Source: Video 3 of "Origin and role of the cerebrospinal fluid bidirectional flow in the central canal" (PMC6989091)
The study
The authors image the central canal, the fluid-filled channel of the spinal cord, in zebrafish embryos about 30 hours post fertilization, and combine this with modelling to ask how the fluid in it moves and what that does for development.

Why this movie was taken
It is part of the basic description of cilia in the canal. Embryos carry Tg(β-actin:Arl13b-GFP), in which GFP labels all cilia, motile or not (bright in this greyscale image). They were mounted on their side in agarose and paralysed with alpha-bungarotoxin. Per the methods, they came from incrosses of fish also heterozygous for a scospondin mutation; the genotype of this embryo is not stated. Single panel, spinning disk confocal, 40X objective, 100 frames per second for about 3 s (printed clock 0.00 to 2.99 s), replayed at 10 frames per second; the file repeats each image about three times. Scale bar 15 µm. A white rounded box is drawn on the frames; its meaning is not stated, it probably marks the canal. Orientation is not labelled.

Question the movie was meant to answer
How are the cilia distributed in and around the canal, and how, if at all, does each one move over time?

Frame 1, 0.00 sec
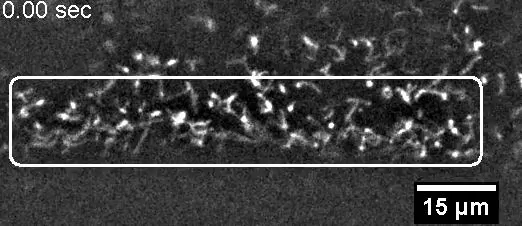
The central canal is a narrow, fluid-filled tube lined by neuroepithelial cells, including floor plate cells ventrally, whose cilia project into the cerebrospinal fluid. Arl13b, a small GTPase of the ciliary membrane, carries GFP into motile and immotile cilia alike, so the label shows where cilia are but only movement can show which ones beat. In motile cilia, dynein arms slide the axonemal microtubule doublets to bend the shaft and push fluid; in zebrafish embryos of this age, other work finds motile cilia mostly on the ventral side, commonly beating at 10 Hz or more. At 100 frames per second the film can resolve such cycles, and paralysis removes the muscle contractions that would otherwise displace the canal.

Here the cilia crowd the boxed region as curved shafts a few micrometres long and compact spots, probably short cilia or shafts seen end-on. They surround dark gaps that are likely lumen. Fine, faint shafts are densest along the lower border, perhaps the ventral wall, with almost no cilia beyond it, while scattered cilia on the opposite side probably belong to cells of the surrounding spinal cord. The shafts point in varied directions. Some of the hazy ones may be sweeping during the exposure or lying out of focus; one frame cannot distinguish these.

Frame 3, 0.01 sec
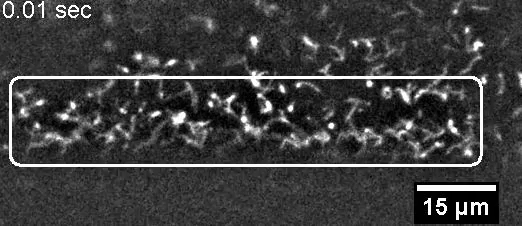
The cilia along the lower border are beating: within a hundredth of a second many of their shafts take up new positions and curvatures. One faint, straight shaft near the lower wall appears replaced by a longer, curved one whose lower end lies in almost the same place while the rest has swung over by a few micrometres. If this is one cilium, it is anchored at the wall and its free part moves at a few hundred micrometres per second, fast enough to suggest dynein-driven bending. Single frames cannot yet give a frequency or show whether neighbours are coordinated.

Most bright spots and short shafts in the upper part of the canal, and the cilia of the surrounding cord, barely move. Tissue drift therefore cannot explain the change, and these cilia are probably immotile or momentarily slow. The contrast supports the lower border being the ventral wall, and suggests that many of its hazy shafts were sweeping during the exposure.

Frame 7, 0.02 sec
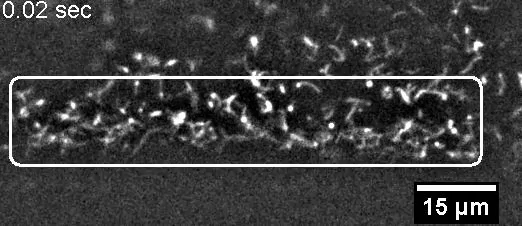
The ventral cilia are still beating, and the redrawing now reaches toward mid-lumen. At the previous time point a faint shaft arched up from the lower wall to meet a short, steep shaft. Now the arch is gone and a long, faint, low-lying line runs along the wall beneath. The upper part of the steep shaft was already in this place at the two earlier time points, so it probably belongs to a separate, largely still cilium that the beating one sweeps past. The low-lying line spans roughly 10 µm and could be one cilium laid almost flat or several overlapping. Several shafts cross here, so identities are uncertain.

Just above, the branched-looking group and a slender curved cilium near the upper border hold their places and shapes for a second interval. That cilium is several micrometres long, so length alone does not predict beating here. These cilia are probably non-motile, though 20 ms may cover no more than one beat. The patch around the vanished arch now looks much as it did at 0.00 s, a first hint that one cilium has swung up and back within 20 ms. Three samples cannot establish a rhythm, and coordination remains open.

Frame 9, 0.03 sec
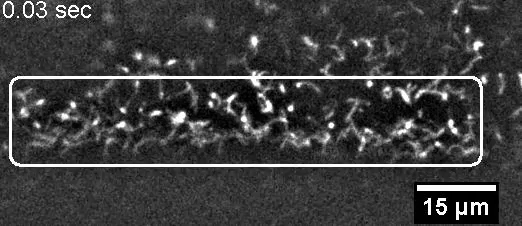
The ventral cilia keep bending through a third 10-ms interval, and in mid-canal one of them has now visibly come round: the arch that joined the steep shaft at 0.01 s and was gone at 0.02 s stands again in nearly the same pose. With 0.00 and 0.02 s also alike, this fits a cycle of about 20 ms, near 50 Hz, although at 10-ms sampling a somewhat different or faster beat could look the same. The long low-lying line fades as the arch returns, so it is probably part of that alternation, whether drawn by one cilium or by several overlapping.

Toward one end of the canal, compact bright spots near the wall have given way to faint oblique shafts. Probably cilia that pointed toward the viewer have swung into the focal plane, as expected if dynein-driven bending is not confined to it. Nearby, an arched cilium keeps its lower end in about the same place while its crest drops by 1-2 µm, again fitting a shaft anchored at the wall. These cilia do not repeat their earlier poses, so the rhythm is not shared along the whole wall.

Most bright spots and curved shafts nearer the upper wall still hold their poses, strengthening the case for immotility.

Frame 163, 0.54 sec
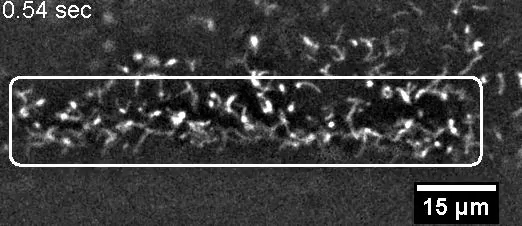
The ventral cilia are in sustained beating: half a second and probably many strokes later, the canal has the same architecture, with a restless band along the lower wall and stable cilia above it. ATP-driven dynein sliding probably keeps each shaft bending while its basal body holds it to the wall. In the last few hundredths of a second, one arched cilium lifts its crest, flattens, lifts and flattens again, with its lower end nearly fixed. That again suggests a cycle of about 20 ms, or 50 Hz, but this is the limit of 100-frame-per-second sampling, so rates a little below and above 50 Hz cannot be told apart.

The curved cilium near the upper border, most bright spots and the cord cilia keep their poses, making immotility much likelier than a momentary pause. The T-shaped shaft in mid-lumen keeps its upper part while its lower connection changes, probably as beating ventral cilia cross it. Neighbours show no clear shared phase.

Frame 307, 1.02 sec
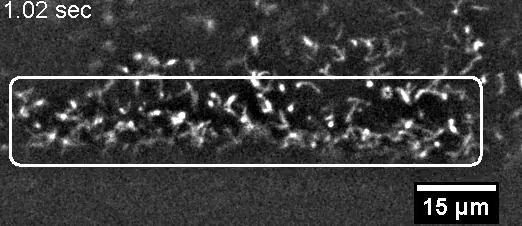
The ventral cilia are still beating about half a second later, with no visible loss of vigour. Supply of ATP to their dynein motors therefore seems steady, and because the embryo is paralysed the motion cannot be driven by muscle.

In the last few hundredths of a second, a cilium arching from the slanted shaft above the lower wall appears, vanishes, returns and vanishes again. Along the wall, thin continuous outlines alternate with haze and bright spots on a similar two-step rhythm. This supports a beat near 50 Hz in more than one cilium, but sampling at 10-ms intervals could make slightly different frequencies look alike, so it does not prove synchrony.

A much slower change has happened just above the band. A branched-looking group held a bright crossbar until about 0.9 s, then lost it within roughly 0.1 s, leaving a V. One of its shafts has probably swung aside or out of focus, pushed by fluid or neighbours or moving itself, so not every cilium outside the fast rhythm is fixed. The T-shaped shaft again keeps its upper part while its link to the wall comes and goes, and the curved cilium near the upper border stays put, so local flow is probably too weak to bend those visibly.

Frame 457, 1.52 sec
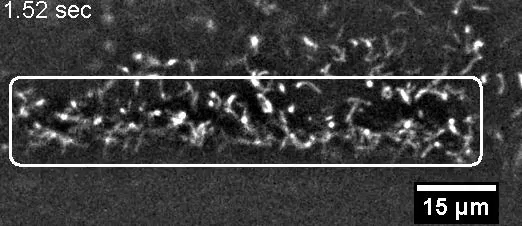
The ventral cilia are still beating at 1.52 s with the same vigour, and the canal's two populations have not changed places, so the restless ventral band and the still cilia above it are stable over many strokes.

In the last few hundredths of a second, the faint arch beside the slanted shaft is present, absent, present and absent again. On the wall beneath, a flat line alternates with a cup-shaped outline about 4-5 µm wide, either one strongly bent cilium or two overlapping. This again fits a beat near 50 Hz, but the wall cilia formed no such cup at 1.02 s, which a beat locked at exactly 50 Hz should have repeated. Their frequency is therefore probably slightly off 50 Hz or varies.

Not every cilium shares this rhythm: below the T-shaped shaft, a long curved one appears clearly only once in these moments. It may beat at another rate or sweep through focus, so the cilia are probably not all synchronized.

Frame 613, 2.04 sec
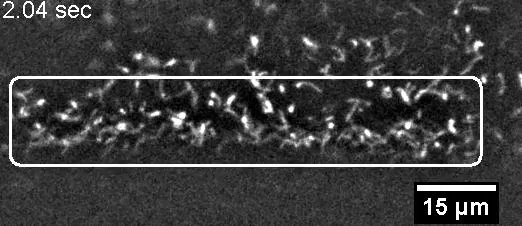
The ventral cilia keep beating at 2.04 s with no visible loss of vigour, while the cord cilia, the curved cilium near the upper border and most bright spots hold their poses. The canal's two populations have therefore stayed separate for about two seconds.

In mid-canal, the rounded arch beside the slanted shaft again appears, vanishes, returns and vanishes over the last 40 ms, so the two-step rhythm near 50 Hz persists there. Toward one end, the wall cilia differ: a shallow trough rising obliquely into the lumen lasts two successive samples, gives way to a low arch, then re-forms. That fits a beat of about 30-35 Hz or an irregular one, though overlapping shafts could mimic it. Neighbouring groups thus probably beat at different rates, each driven by its own axonemes rather than a shared pacemaker.

The bright spot at the top of that trough looks stretched when the trough meets it and compact when the shaft has swung away. The spot itself stays bright in the same place throughout, so it is probably a still cilium, short or seen end-on, with a motile neighbour sweeping up against it. Motile and still cilia therefore meet at the upper edge of the band.

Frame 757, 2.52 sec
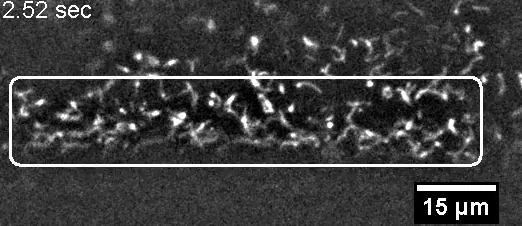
The ventral cilia are still beating at 2.52 s, and about two and a half seconds without visible decline suggests steady ATP use by dynein. The curved cilium near the upper border and the cord cilia hold their poses, but the T-shaped cilium has changed: after holding still for two seconds, its crossbar settled about half a micrometre toward the ventral wall between about 2.05 and 2.3 s, without oscillating. That is far too slow for a beat. A passive cilium was probably nudged by fluid or a neighbour, or one end tilted through the focal plane.

Toward one end of the canal, a faint cilium low on the wall lies bent over, rises into an oblique shaft, stays raised for the next sample, then lies nearly flat again. If this is one cilium, it takes about 30 ms to return, near 33 Hz. In mid-canal, a closed loop breaks into zigzag shafts and then haze that lasts two samples, also slower than a two-step beat. Yet the wall cilium below the slanted shaft still lifts and flattens on alternate samples, so the rhythm near 50 Hz continues beside slower ones. Different cilia, rather than different moments, probably account for the two estimates. Overlap and 10-ms sampling still limit both.

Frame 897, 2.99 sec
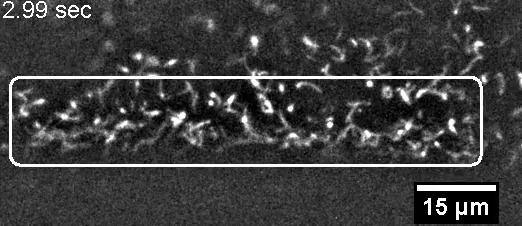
The ventral cilia are still beating at the end of the film, and one now shows how it bends. Below a bright immotile pair, a faint shaft about 9 µm long keeps its lower end on the wall. Over the last 40 ms it slopes up into the lumen, arches, droops beyond a crest nearer the wall, then rises again, its free end moving about 3 µm in the final 10 ms. The changing curvature suggests dynein sliding that shifts along the axoneme, rather than a stiff rod pivoting at its base. The nearly recovered slope implies about 30 ms for this stroke, but one cycle cannot fix the rate. An adjacent oblique shaft breaks up and re-forms over the same 30 ms, which could mean similar rates or local coupling, but 10-ms sampling could disguise faster beats.

Just above the band, the branched-looking group regained a tilted crossbar near 2.85 s, within about 50 ms, so at least one cilium there can change pose abruptly without beating continuously. Most other cilia above the band and in the cord keep their poses, and the T-shaped one holds its lowered crossbar. About three seconds of film thus support a motile, ventrally concentrated population beside largely still ones. Any net flow remains unmeasured here.

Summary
The central canal is a fluid-filled tube whose lining cells project cilia into the cerebrospinal fluid. Arl13b-GFP marks both motile and immotile cilia, so movement separates the two. From 0.00 to 2.99 s, cilia along the lower, probably ventral, wall beat without measurable decline in a band about 7 µm deep. Their bases stay near the wall while their shafts bend and sweep several micrometres into the lumen, as expected of ATP-driven dynein; with muscle paralysed, muscle contraction cannot explain it. Between 0.00 and 0.03 s one mid-canal arch already completes a cycle, and at 2.99 s one shaft about 9 µm long changes curvature as it swings.

The kymograph, crossing one site, shows the band flickering every two to three samples throughout, near 40 Hz there. Along the canal apparent rates run from about 29 to 50 Hz, though 10-ms sampling could disguise faster beats. A hazy signal higher on that line persists without rapid flicker. Most cilia above the band and in the surrounding cord keep their poses, so they are probably immotile, but two near or above the band shift slowly or abruptly. Such beating presumably stirs or transports fluid, but no flow was measured.

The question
The movie answers this partly. Distribution is fairly clear: cilia crowd the canal, rapidly moving ones concentrate along the lower wall, mostly still ones lie above, and others are scattered in the tissue above the canal. Several anchored bases along the lower wall lean the same way; embryonic ventral cilia are reported to be motile and tilted toward the tail (PMC10617989), so this is probably the caudal tilt. How each cilium moves is less clear, because shafts overlap and leave the focal plane. Local rates differ, near 48 Hz in mid-canal and 34-42 Hz at several sites toward both ends, so there is no canal-wide common rhythm. Unlabelled orientation leaves "ventral" inferred, though other work also finds motility greatest ventrally (PMC6143598). One embryo of unstated genotype cannot establish what is typical.

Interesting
1. At the kymograph site the upper reach of the band rises and falls over tenths of a second until about 1.2 s, then stays about 1 µm lower. Sampling could produce part of the early modulation, but not readily the lasting drop. Beat amplitude or plane may have changed, or a cilium may have tilted. The change is clear, its cause uncertain. Sparse labelling filmed at 500 frames per second or more would test it.

2. Beating groups differ in apparent rate, and even two mid-canal neighbours differ slightly, 47.7 and 48.7 Hz, suggesting local pacing without locking. That the rates differ is fairly secure; their true values are not, because rates above 50 Hz would fold back below it. Faster imaging with frequency and phase maps, repeated at several focal planes, would test this.

3. Some cilia outside the fast rhythm still move. A branched-looking group just above the band loses its crossbar near 0.9 s and regains a tilted one near 2.85 s, and the T-shaped cilium's crossbar settles about half a micrometre between about 2.05 and 2.3 s. The changes are clear while most neighbours stay put, so tissue drift is not the cause; whether fluid, contact or the cilia themselves move them is unknown. Fast volumetric imaging with tracer beads, with and without ciliary beating, could separate these.

